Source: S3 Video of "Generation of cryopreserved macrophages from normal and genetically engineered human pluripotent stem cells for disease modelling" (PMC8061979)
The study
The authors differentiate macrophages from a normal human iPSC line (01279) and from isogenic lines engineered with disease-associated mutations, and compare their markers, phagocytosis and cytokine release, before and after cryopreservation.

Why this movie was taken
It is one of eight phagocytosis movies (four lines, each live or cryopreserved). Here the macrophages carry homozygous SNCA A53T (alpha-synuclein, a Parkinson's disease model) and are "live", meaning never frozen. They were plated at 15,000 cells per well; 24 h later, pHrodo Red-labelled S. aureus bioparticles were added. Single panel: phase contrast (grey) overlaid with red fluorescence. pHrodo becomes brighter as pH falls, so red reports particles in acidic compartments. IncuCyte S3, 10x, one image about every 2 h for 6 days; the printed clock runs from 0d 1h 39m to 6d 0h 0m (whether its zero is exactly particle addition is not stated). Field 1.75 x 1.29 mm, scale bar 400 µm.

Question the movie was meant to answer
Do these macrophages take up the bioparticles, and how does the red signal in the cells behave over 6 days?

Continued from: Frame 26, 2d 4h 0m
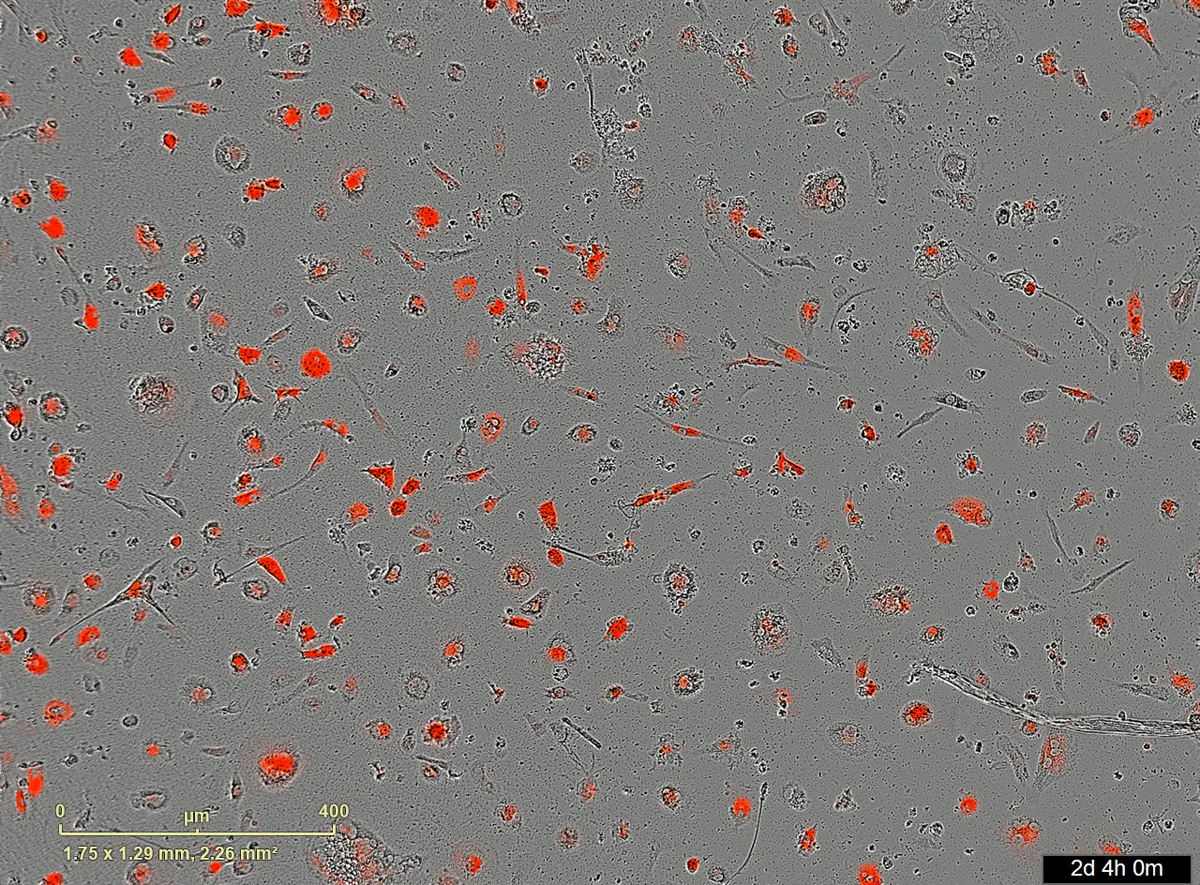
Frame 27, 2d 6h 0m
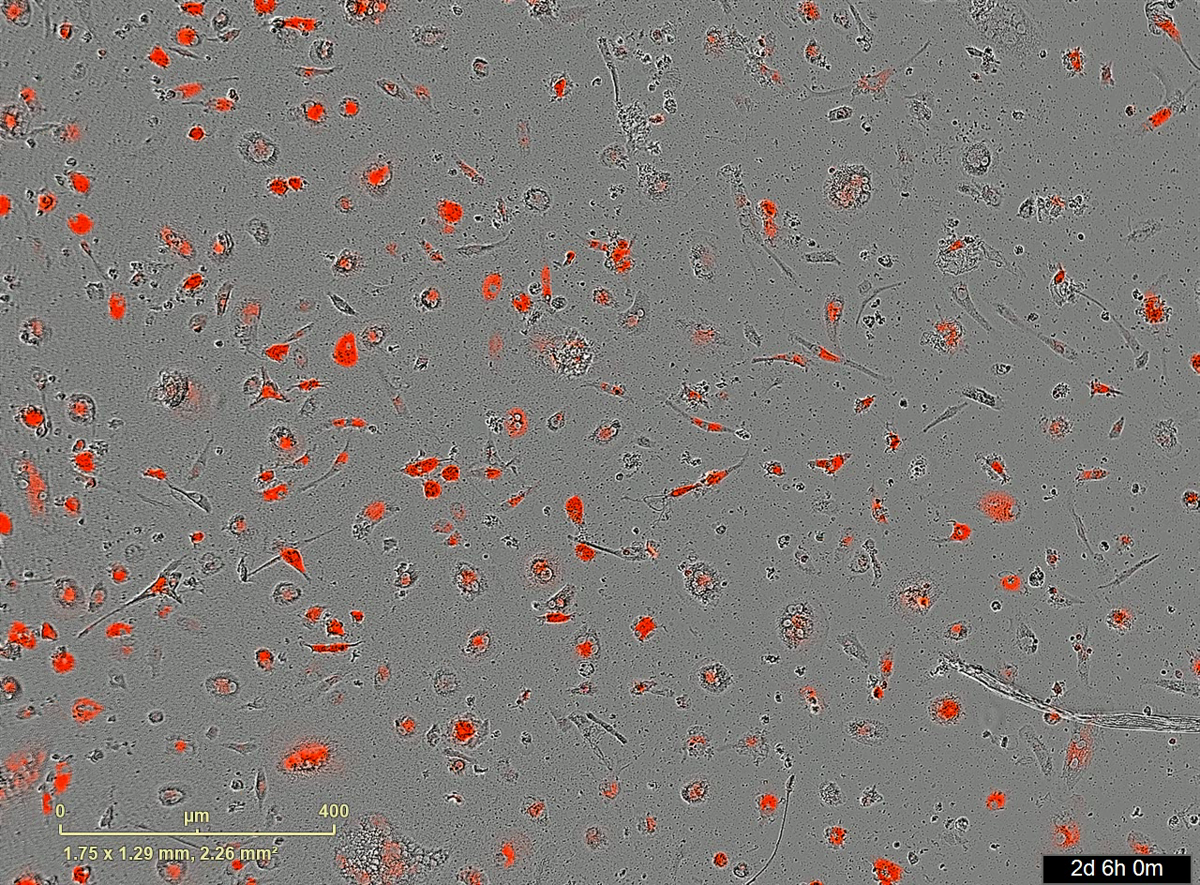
The macrophages still hold acidified cargo and the pHrodo signal shows no clear population-wide change, so these 2 h are mainly about cell shape. The whole field, including debris, shifts together, so that shared displacement is not migration.

The strongly loaded cell that had rounded up is now upright and angular, still bright. This strengthens the view that its rounding was a reversible cytoskeletal state, not death. A short bar-shaped cell becomes a slim spindle with a fine process at each end, while a nearby triangular cell fills out into a horizontal oval beside two compact neighbours.

The star-shaped cell keeps its longest arm almost fixed at the tip while an opposite arm shortens markedly, probably because one adhesion holds while another releases under actomyosin tension. A small labelled cell elongates to meet the tip of an unlabelled spindle cell, with no evident signal transfer. I see no widespread detachment.

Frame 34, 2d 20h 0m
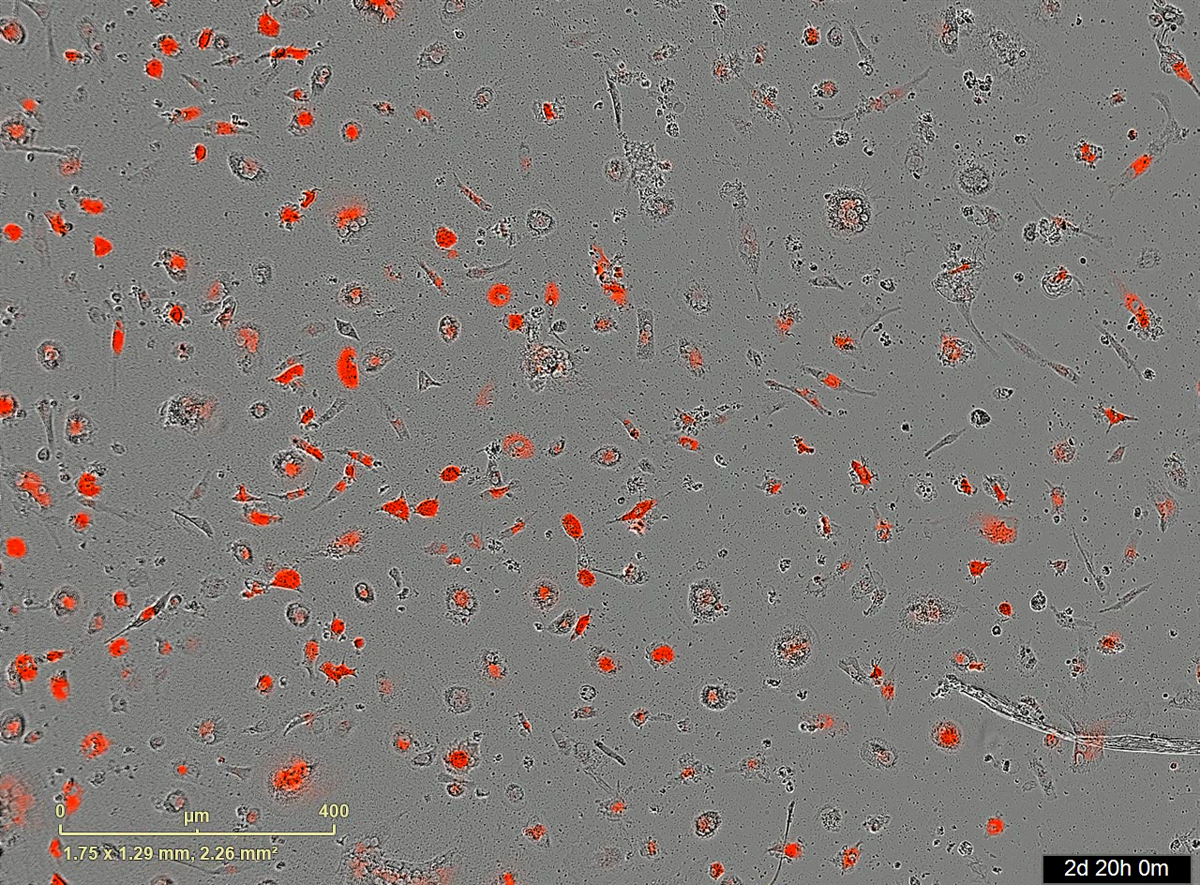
The macrophages still retain acidified cargo as they approach day three, with no clear population-wide change in pHrodo signal over these 14 h. Their phagolysosomes thus stay acidic and labelled while actin and adhesions reorganise around them.

The strongly loaded cell that had become upright and angular lengthens into a tilted oval by 2d 14h, rounds up by 18h, then stands upright again as a crescent at 20h, still bright. Lower down, a labelled bar-shaped cell shortens into a compact block by 14 to 16h, then sends out several points to become a star by 18h, probably through new protrusions anchoring in different directions.

A long, thin process reaching a triangular loaded cell shortens stepwise and is largely gone by 20h, while that cell's body broadens. This fits adhesion release and actomyosin retraction, although the process might belong to an adjoining unlabelled cell. Three bright neighbours rearrange but stay distinct, so prolonged proximity brings no evident fusion. I see no widespread detachment.

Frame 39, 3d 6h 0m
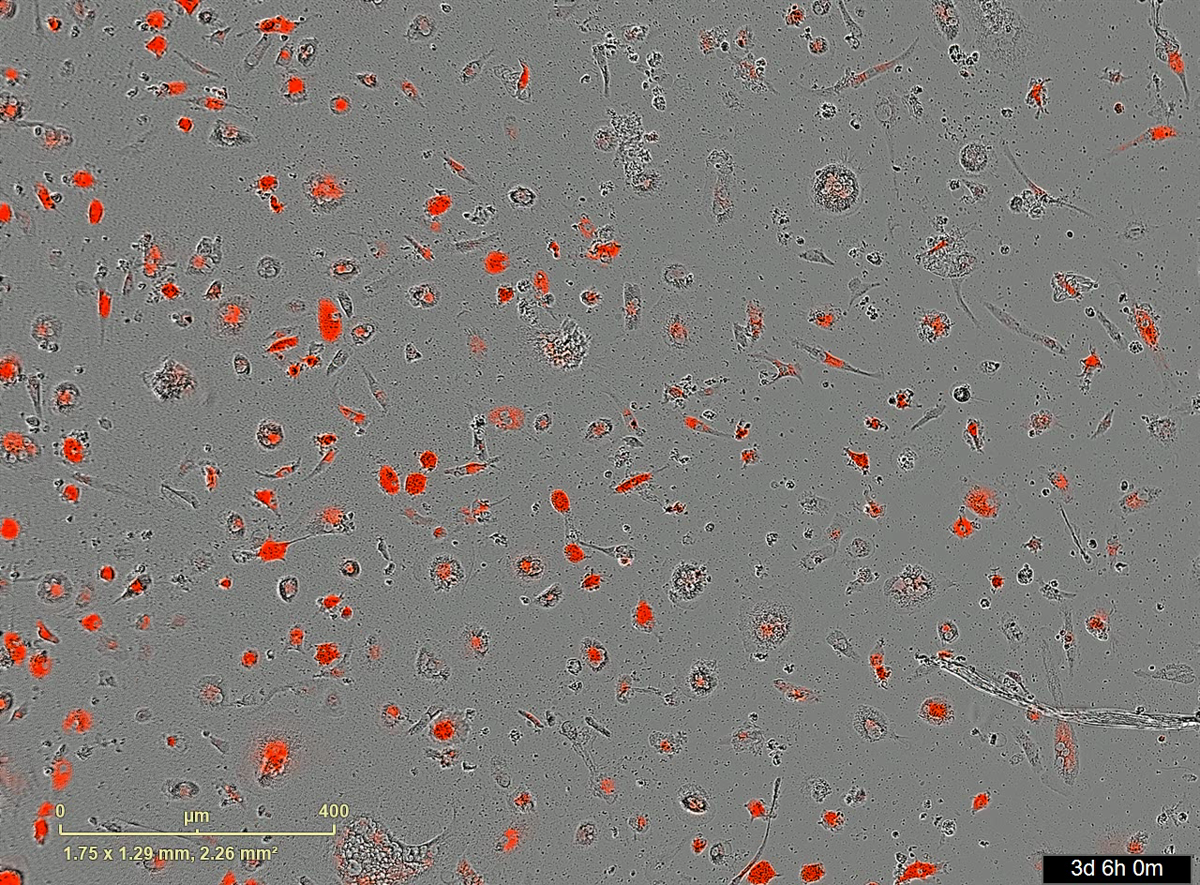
The macrophages still hold their phagocytosed cargo in acidic compartments past day three. The pHrodo signal slips only slightly over these 10 h, but about a tenth fewer cells now carry clear signal than at its high point near two days, an early hint that labelled cells are being lost or are dimming. Meanwhile their contacts change. A bright oval cell closes in on two bright triangular neighbours; the three touch by 3d 2h, then loosen into three rounded, separate bodies by 6h. This strengthens the case that close contact here is transient, with no evident fusion.

A strongly loaded angular cell regains a link to its granular neighbour. A short stub points that way at 2d 22h, and a thin process joins the two from 3d 0h, clearest at 4 to 6h. This is the triangular cell whose earlier process had disappeared by 2d 20h, so the connection has re-formed, probably by new protrusion from one of the cells; signal transfer is not evident. The large loaded crescent straightens into an upright block without obvious dimming, so its cytoskeleton reshapes around retained phagolysosomes.

A large granular cell to its lower left is now only weakly labelled and fades by about a third over this interval. A loaded neighbour may have moved away or out of focus, though local loss of label or acidity is possible. I see no widespread detachment.

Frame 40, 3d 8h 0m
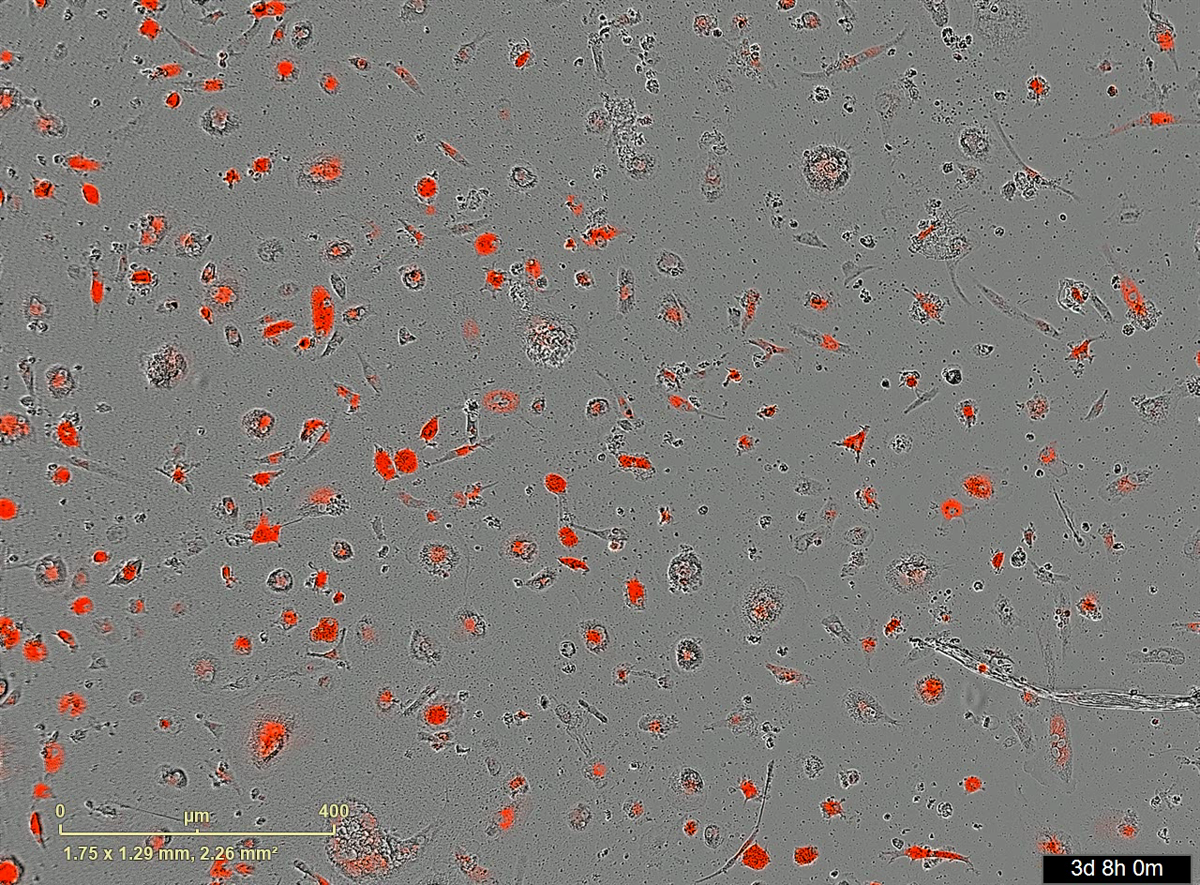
The macrophages keep their cargo acidified and keep crawling, with no clear population-wide change in pHrodo signal over these 2 h. Setting aside a shared field shift, the trio of bright, rounded neighbours now separates. One takes on a pointed outline and moves slightly away, while the other two stay pressed together but distinct. This fits one cell repolarising its actin and again gives no evidence of fusion.

The strongly loaded angular cell remains joined to its granular neighbour by the thin process and sends up a new short protrusion. The strand is therefore more than a momentary contact, but it still shows no evident signal transfer.

Nearby, a labelled cell seems to crawl roughly 40 µm onto a slim, unlabelled cell, giving a star-shaped outline with signal at its centre. I read this as overlap rather than new uptake or fusion, though the 2 h gap leaves that open. I see no widespread detachment.

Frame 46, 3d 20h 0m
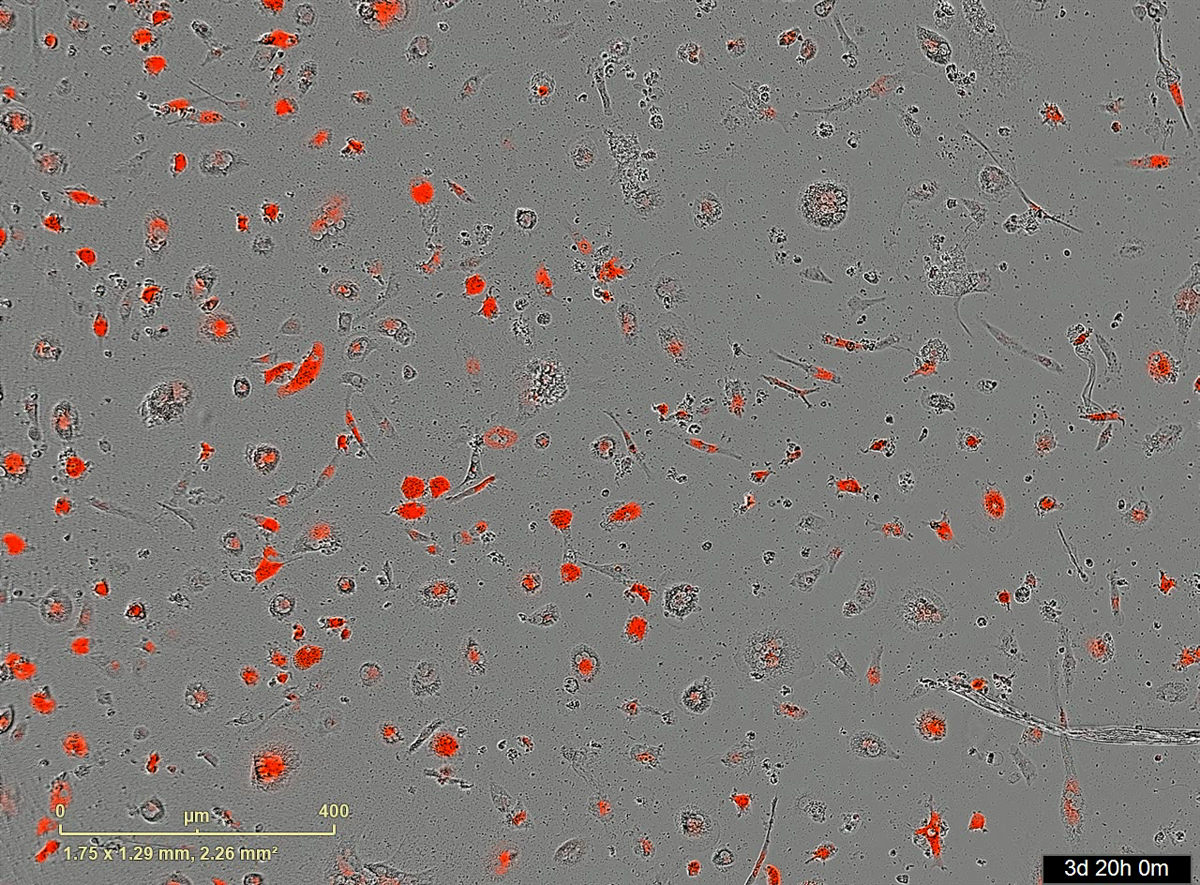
The macrophages still hold their cargo in acidic compartments late on day four, and the pHrodo signal shows no clear population-wide change over these 12 h. Retention and cell movement therefore continue side by side, though saturation could hide modest loss.

In the bright trio, the two pressed cells rearrange until one lies above the other by 12h. The pointed cell that had moved off then rounds up and returns by 20h, leaving three distinct bodies in contact again. Repeated meeting and parting strengthens the case for contact without fusion.

The large loaded upright cell keeps its form until about 16h, extends a tapered lower end by 18h and is a slanted crescent by 20h. Lower down, a blocky loaded cell stretches obliquely by 16 to 18h, then becomes compact again. Both stay bright, probably as actin protrusion and actomyosin contraction reshape them around retained phagolysosomes. I see no widespread detachment; the large vacuole-filled body mostly leaves view through a field shift.

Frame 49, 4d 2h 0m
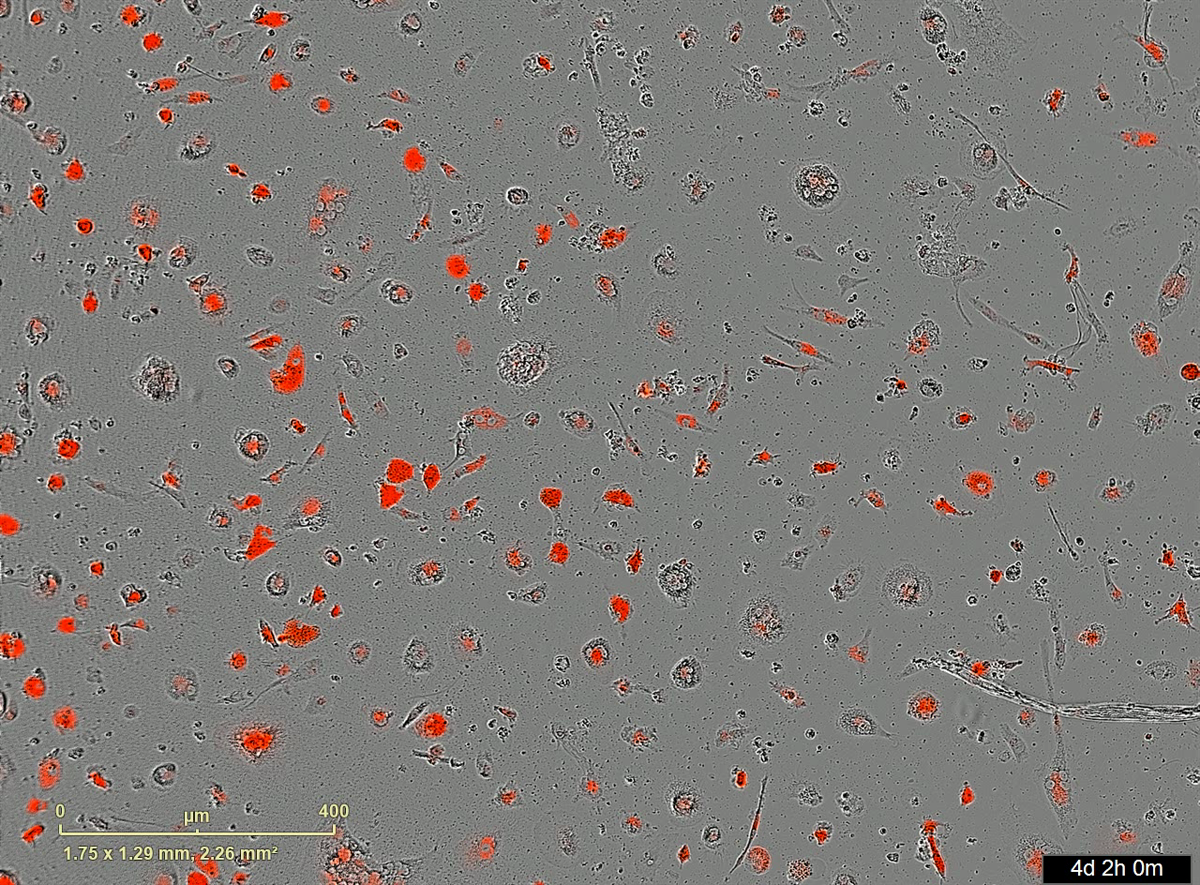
The macrophages still hold acidified cargo past day four, with no clear population-wide change in pHrodo signal over these 6 h, so phagolysosome retention continues while the cytoskeleton keeps remodelling around it. The large loaded crescent bends into a boat-like curve by 22h and 4d 0h, then stands up again as a broader crescent by 2h, staying bright.

In the bright trio, one cell elongates into a block by 4d 0h and is a separate, pointed body by 2h, while its two partners remain pressed together. This is another parting after contact, probably driven by repolarised actin, and again gives no evidence of fusion. Lower down, a blocky loaded cell stretches and broadens as small labelled neighbours gather at its side; by 2h one lies beside it as a slim spindle.

The large vacuole-filled body partly re-enters view with the field shift and carries patchy signal, which could be its own cargo or that of adjoining cells. The separate granular cell near the crescent, in contrast, has become only faintly labelled, so granular cells differ in how long their signal lasts. I see no widespread detachment.

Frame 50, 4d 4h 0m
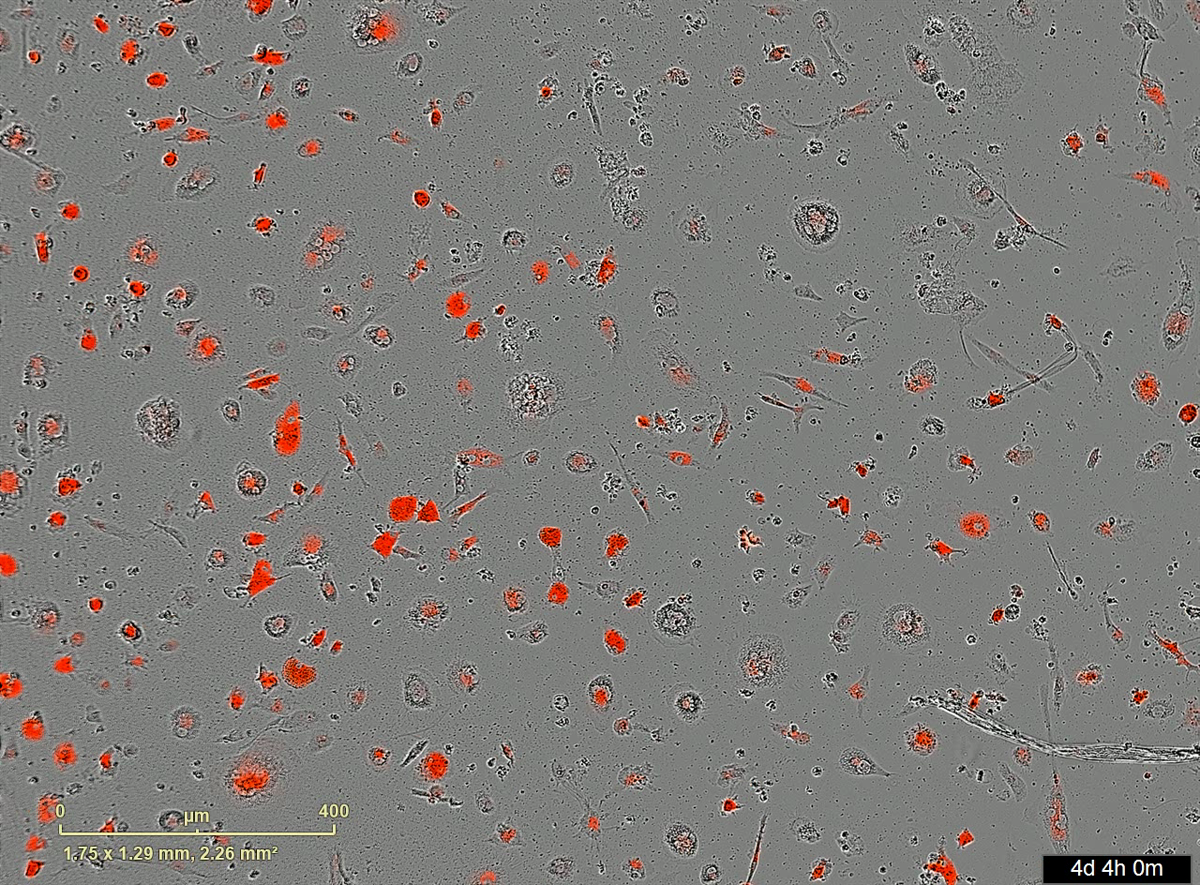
The macrophages still keep their cargo acidified, with no clear population-wide change in pHrodo signal over these 2 h, while contacts and shapes turn over quickly. In the bright trio, the partners switch: the pointed cell now abuts one of the pressed pair, and the other, angular and spiky, has pulled away toward a weakly labelled neighbour. Pressed together for many hours yet able to part, these cells argue further against fusion.

The large loaded crescent closes its notch into an upright teardrop, and the blocky cell below rounds into a smooth bowl as its slim neighbour detaches and becomes star-shaped. Both stay bright, so actin and adhesions probably reorganise around retained phagolysosomes.

On the opposite side of the field, a loaded spindle body compacts and moves roughly 75 µm after allowing for the shared field shift, remaining joined to a second labelled cell by long, curved processes. Tension along an anchored process could guide it, but their ownership is unclear. I see no widespread detachment.

